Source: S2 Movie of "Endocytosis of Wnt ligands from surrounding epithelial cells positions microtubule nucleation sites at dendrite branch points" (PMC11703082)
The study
The authors image sensory neurons in living, immobilised 3-day-old Drosophila larvae and test whether signals from surrounding cells, and endocytosis in the neuron, affect where microtubules are nucleated in dendrites.

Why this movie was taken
It is part of the description of endocytic proteins in dendrites of ddaE, a Class I dendritic arborization neuron. No injury or drug treatment is described for it. Two panels show the same field. Left, red: RFP-tagged clathrin light chain (RFP-Clc), a UAS transgene expressed with TMC-Gal4; clathrin coats forming endocytic vesicles but can also be on transport packets. Right, green: AP2alpha-GFSTF, the endogenous AP-2α protein tagged with GFP, a subunit of the adaptor complex that links cargo to the clathrin coat; it does not depend on the neuronal driver. White arrowheads were added by the authors to point out chosen spots. The printed clock runs from 0 to 12 s over 13 frames, about 1 s apart. Scale bar 5 µm.

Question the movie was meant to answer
Where are the two proteins found in the dendrite relative to each other, and how does the signal of each behave over time?

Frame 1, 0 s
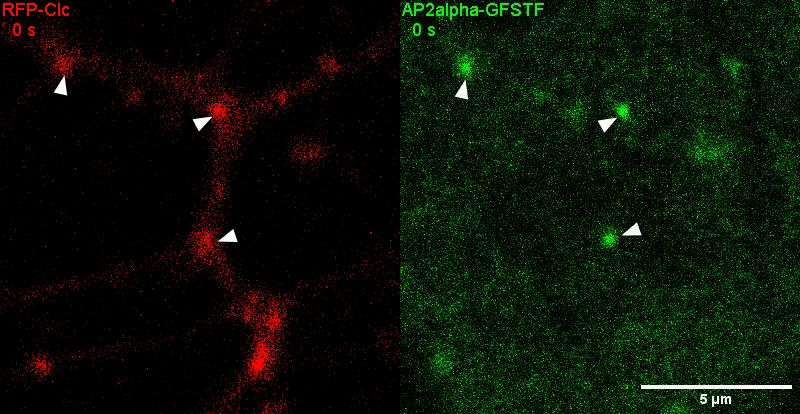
The ddaE dendrite takes up membrane and receptors by clathrin-mediated endocytosis. AP-2 binds PIP2 and cargo at the plasma membrane and recruits clathrin, whose lattice helps bend the patch into a vesicle. Clathrin also coats carriers from Golgi and endosomes, where other adaptors serve, so AP-2 is the more specific mark of plasma-membrane sites. In cultured cells a single pit lasts about a minute on average (PMC2731173), so 12 s can test whether sites persist or move, but may not span a whole cycle.

At the start, clathrin light chain fills the dendrite faintly, as expected if much of it is soluble, and concentrates in patches. AP-2α instead forms compact spots at the three marked sites, each over a clathrin enrichment. Two lie at obvious branch junctions, and the third, on the upper branch, sits where a very thin side process appears to join, so all three are probably branch points. They are probably endocytic sites, perhaps clusters of pits too close to resolve. The strongest clathrin accumulation, in the lower dendrite, has no equally strong AP-2α spot, so it may be internal clathrin, although overexpression could contribute. Fainter AP-2α also accompanies some unmarked clathrin patches. Because the endogenous tag labels all cells, the AP-2α haze probably includes overlying epidermis. One frame cannot show whether either protein is turning over.

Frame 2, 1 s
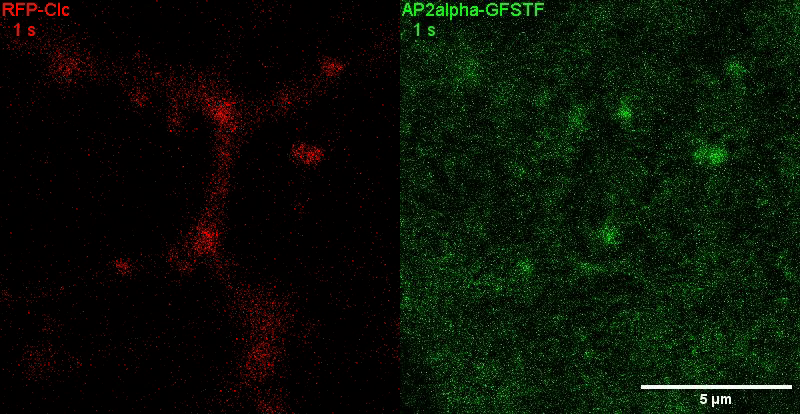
Clathrin and AP-2α stay paired at the two marked branch junctions, so these probable endocytic sites hold their place for at least a second, although the AP-2α spots look softer. The same pairing appears at a site away from the main branches, where both proteins are now sharper, and on the thin lower-left branch, where a clathrin spot stands out with faint AP-2α at the matching position. Since clathrin expression is driver-dependent, the isolated patch is probably a neuronal process at another depth.

AP-2α at the marked upper-branch site fades and spreads, while the strong clathrin accumulation in the lower dendrite becomes diffuse. These losses do not show uncoating or vesicle departure: distant structures blur while others sharpen in the same second, which fits a small shift in tissue depth better. Coat assembly usually takes much longer, so the newly clear spots were probably already there.

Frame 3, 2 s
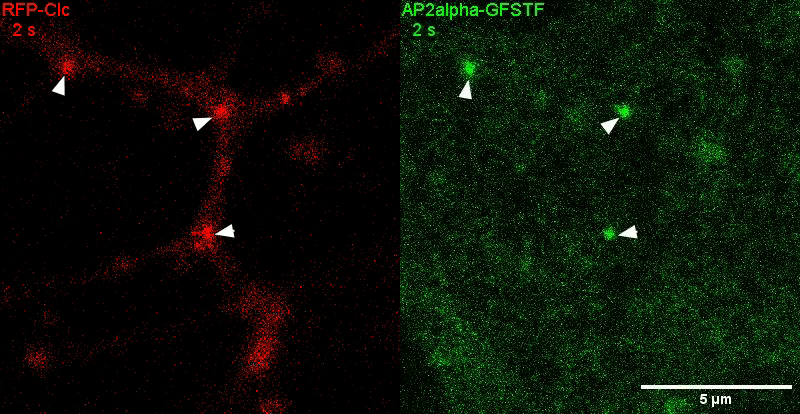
AP-2α and clathrin are again concentrated together at all three marked sites, so these probable endocytic sites have kept their positions for 2 s. The upper-branch site is the telling one: its AP-2α spot, spread out a second ago, is compact again in the same place, with clathrin enriched beneath it. Losing and rebuilding a coat that fast is unlikely, and the off-branch patch blurs in both proteins as the dendrite sharpens, so this supports the depth-shift explanation.

In focus, AP-2α occupies spots only about 0.4 µm wide, close to the resolution limit, so each could be a single pit or a tight cluster. Clathrin spreads more broadly around them, probably as soluble protein plus other coated membranes. A small clathrin spot on the right-hand branch and the strong accumulation in the lower dendrite lack comparable AP-2α spots; they may be internal carriers, or sites with too little AP-2 to detect.

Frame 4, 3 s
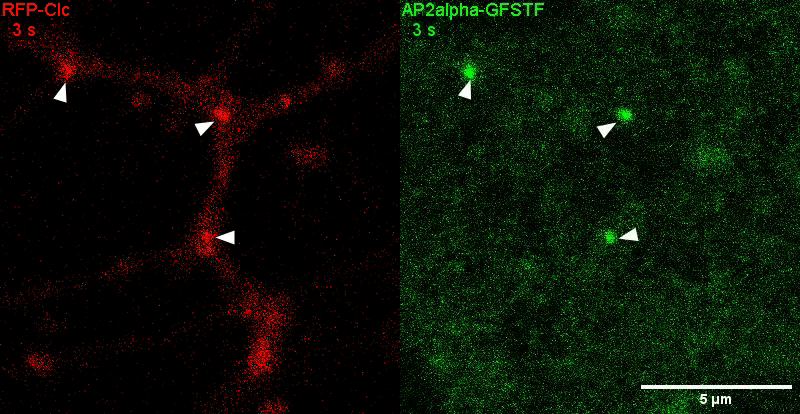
The probable endocytic sites hold in place for another second: AP-2α stays compact and bright at all three marked positions, each over a clathrin enrichment. The sites and the dendrite move together by only about 0.1 µm, so this is tissue drift, not travel along the branch. That stability fits coats anchored at the plasma membrane, where AP-2 binds PIP2 and cargo, though one second cannot tell a growing pit from a long-lived one. At the lower junction, clathrin again extends well beyond the small AP-2α spot, so much of it there is probably soluble or on other membranes.

Clathrin without matching AP-2α also stays put, both in the right-hand branch spot and in the strong lower-dendrite accumulation. In other neurons, motor-driven carriers often cover about a micron in this time, so if these are internal carriers, they are paused or tethered. No site visibly assembles or disappears.

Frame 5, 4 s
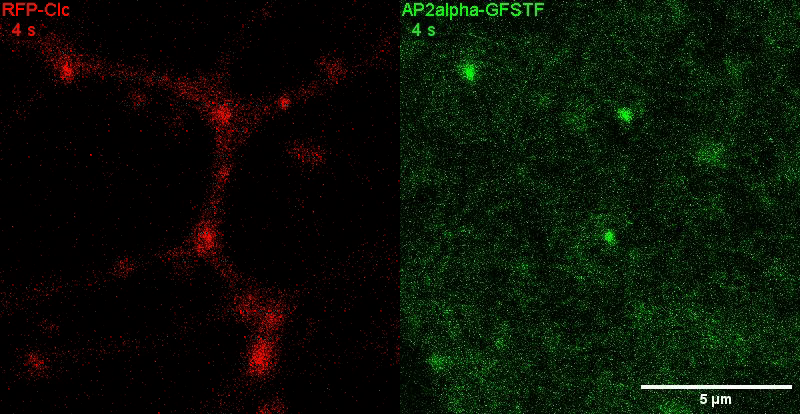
The probable endocytic sites persist for a fourth second, with no sign of assembly, departure or movement along the dendrite. AP-2α remains compact at both branch junctions and on the upper branch, and each spot still overlies concentrated clathrin. Small changes in spot outline are no larger than the earlier frame-to-frame flicker, so they do not show pits splitting or changing shape. Individual AP-2 and clathrin molecules could still be exchanging within a stable coat, which total brightness cannot reveal.

A much smaller clathrin punctum stands out in the shaft between the two junctions, where it has stayed in place since 2 s. It carries no AP-2α spot, so it is probably an internal clathrin-coated carrier that is paused, or one that has already shed its plasma-membrane adaptor. The right-hand clathrin spot and the strong lower-dendrite accumulation also stay put, still without comparable AP-2α spots. Stationary clathrin alone therefore does not identify a plasma-membrane pit; AP-2α narrows down the likely uptake sites.

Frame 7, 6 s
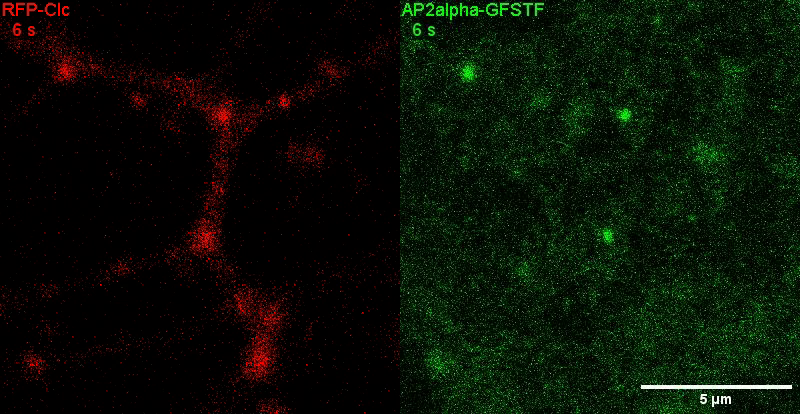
The dendrite now shows a second behaviour of clathrin: the small punctum in the shaft between the two junctions, which had sat still from 2 to 4 s, sets off toward the lower junction. It covers about 0.6 µm by 6 s, roughly 0.3 µm/s, while the marked sites do not move, so this is travel and not tissue drift. Steady progress in one direction suggests motor-driven transport along microtubules better than free diffusion, and no AP-2α goes with it, as expected of an internal clathrin-coated carrier and not a pit.

The three main AP-2α sites have lasted 6 s, each still compact and over concentrated clathrin, so none has completed the loss of its coat. This fits pits partway through assembly or longer-lived coated patches; such a short recording cannot separate them.

Weaker pairing is also present and steady. The small clathrin spot beside the upper branch and the one on the thin lower-left branch each have faint AP-2α at the matching position. These could be smaller pits with fewer adaptors, or sites slightly out of focus. The right-hand clathrin spot, although in focus, still lacks AP-2α, which keeps an internal carrier plausible there.

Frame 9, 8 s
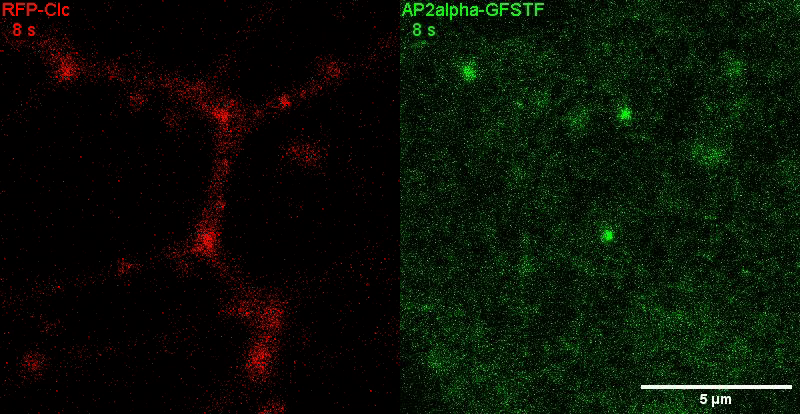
The small clathrin punctum keeps moving down the shaft, adding about 0.5 µm in 2 s, so it has now travelled just over a micron toward the lower junction since 4 s. It still has no AP-2α partner. The sustained, one-way course strengthens the case for a transported carrier.

The three main AP-2α sites have kept adaptor and clathrin for 8 s without moving, so uncoating has not reached any of them. The two junction sites hold nearly the same AP-2α signal. The upper-branch site is a little weaker than at 3 s, while the off-branch patch is stronger; opposite changes in structures at different depths point to slow focus drift, not early coat loss.

Farther out on the right-hand branch, a clathrin patch carries soft AP-2α, as it has since the start, so adaptor is not newly gathering there. It is probably another coated site, less sharply focused than the main three. The smaller clathrin spot nearer the junction has none, so one branch carries both kinds of clathrin structure. The far lower-left patch dims in both proteins, which also fits focus.

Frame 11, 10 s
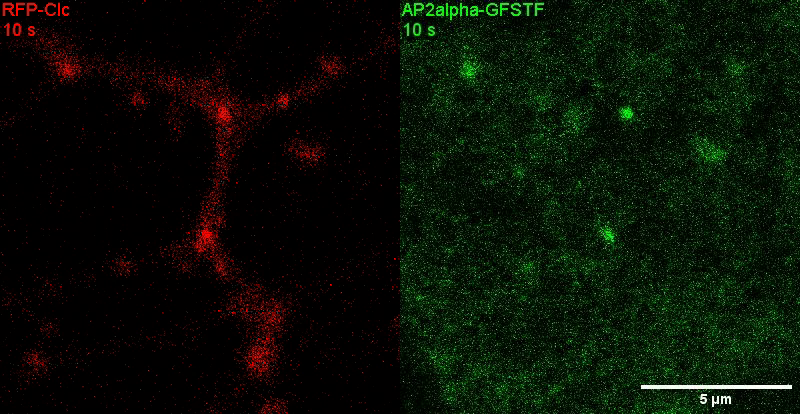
The travelling clathrin punctum comes to about half a micron from the lower junction by 10 s, having covered about 1.6 µm in 6 s, an average near 0.26 µm/s, without AP-2α. On the far side of that junction another small clathrin punctum appears in the dendrite at 9 s and lies slightly farther along at 10 s, also without AP-2α. A spot showed there briefly at 7 s, so it may be a carrier moving back and forth. The stable junction thus has mobile clathrin passing close by it.

The three main AP-2α sites keep both adaptor and clathrin through 10 s. They do not vary together. AP-2α is unchanged at the upper junction. At the lower junction it dims at 9 s, then looks slightly elongated at 10 s; photon noise or slight motion could stretch so small a spot, so a second pit is not shown. The upper-branch site has lost about 40% of its AP-2α signal since 3 s and about a fifth of its clathrin, but the off-branch patch brightens over the same time, so a slow depth shift explains this better than uncoating.

The weak pairings on the outer right-hand and lower-left branches persist without clear gain or loss. A faint AP-2α speck left of the dendrite, present on and off since 1 s, has no clathrin, so it is probably non-neuronal.

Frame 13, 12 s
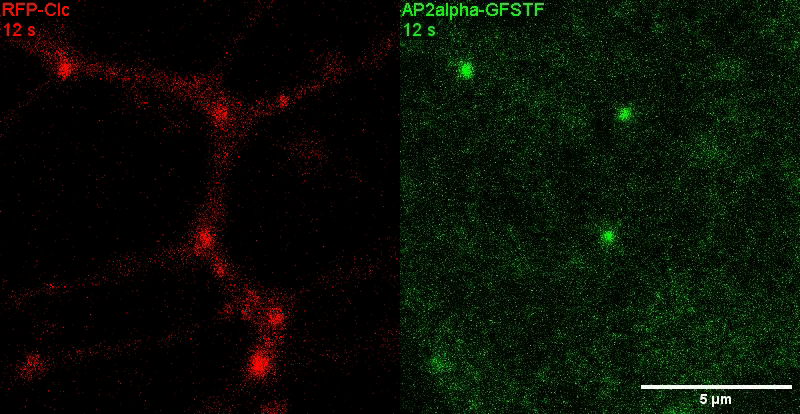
The three main AP-2α sites keep both adaptor and clathrin through the last frame, so these probable endocytic sites persist for the full 12 s without visible uncoating or travel. The lower-junction AP-2α spot is round again, so its elongation was not a lasting split. The upper-branch site regains all the AP-2α signal it had lost by 10 s, and its clathrin with it.

The travelling clathrin punctum can no longer be separated by 12 s; it may have reached the lower junction's clathrin or left focus, and no fusion is shown. The other small punctum stays about 1.2 µm beyond that junction, now clear and still without AP-2α.

Between 11 and 12 s, clathrin in the lower dendrite sharpens into two accumulations, while the off-branch patch and the spot on the thin lower-left branch fade in both proteins. Such abrupt, opposite changes fit a depth shift, not new coat assembly or coat loss, and they show that the upper-branch recovery is also mainly focus. Even in better focus, the two accumulations lack AP-2α spots, which strengthens the case for internal clathrin-coated membranes there, though overexpression remains possible. The far lower-left clathrin patch keeps the faint AP-2α it has had since the start.

AP-2α thus marks a stable subset of clathrin-rich sites, all three main ones at probable branch points; 12 s cannot separate slow-maturing pits from long-lived coated patches.

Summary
The ddaE dendrite probably takes up membrane at a few fixed sites, where AP-2 binds PIP2 and cargo at the plasma membrane and recruits clathrin. AP-2α forms compact spots about 0.4 µm wide at three main sites, each over concentrated clathrin, from 0 to 12 s. Two lie at obvious branch junctions, and the third where a thin process joins the upper branch. They drift slightly with the tissue but do not travel along the dendrite or visibly lose their coats. The upper-branch site softens at 1 s and recovers by 2 s, then weakens by about 40% in AP-2α from 3 to 10 s and recovers by 12 s. An off-branch patch changes in the opposite sense, so focus explains this better than uncoating.

Clathrin is broader and behaves in more than one way. It fills the branches, probably in part as soluble protein, and gathers in stationary patches, some with weak AP-2α. The strongest, in the lower dendrite, has no AP-2α spot. A small clathrin punctum without AP-2α sits in the shaft until 4 s, then travels about 1.6 µm toward the lower junction by 10 s, near 0.26 µm/s. Another appears beyond that junction at 9 s and stays. These are probably internal carriers.

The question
AP-2α and clathrin coincide at the three main sites, but AP-2α is confined to small spots while clathrin also fills the dendrite and concentrates elsewhere. The movie answers the localization question clearly for these sites: 0, 2, 4, 8 and 12 s show the pairing best. Behaviour differs by population: paired sites stay put with fluctuations but no lasting gain or loss, whereas at least one clathrin punctum without AP-2α moves. Lifetime and molecular exchange are not measured, because pits in cultured cells last about a minute (PMC2731173). AP-2α haze from other tissue and possible clathrin overexpression limit conclusions about sites lacking a partner, and no endocytic uptake is shown directly.

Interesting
1. AP-2α sites may favour branch points: all three main sites are at probable junctions. In companion recordings of the same neuron type, stationary clathrin also sits at branch points, for up to 1.5 h when sampled every 3 min, and other work places Rab5 endosomes and microtubule nucleation proteins there (PMC7067398). Confidence is moderate, with chosen sites in one field. Test: map all AP-2α spots in many neurons against randomized positions, with a membrane marker.

2. Mobile clathrin lacks AP-2α while stationary junction clathrin has it. The authors report that moving clathrin puncta become rare when dynamin is inactivated, so the travelling one may descend from vesicles cut from the membrane; Golgi or endosomal carriers are also possible. Confidence is high that it moves, low about identity. Stationary clathrin without AP-2α, in the lower dendrite and near the junction on the right-hand branch, could be endosomes or Golgi outposts. Test: endogenously tagged clathrin with AP-1, Rab and Golgi markers, and microtubule disruption.

3. No main site turns over in 12 s. Companion bleaching movies show branch-point clathrin returning substantially in controls within tens of seconds and more slowly or less when dynamin is impaired. A lasting platform that exchanges clathrin is therefore a plausible reading of these sites. In rat hippocampal dendrites, stationary clathrin structures also include minutes-long ones (PMC8813055). Confidence is high for persistence, moderate for a platform. Test: image for several minutes in z-stacks, bleach AP-2α to measure exchange, and block scission with temperature-sensitive dynamin (shibire).

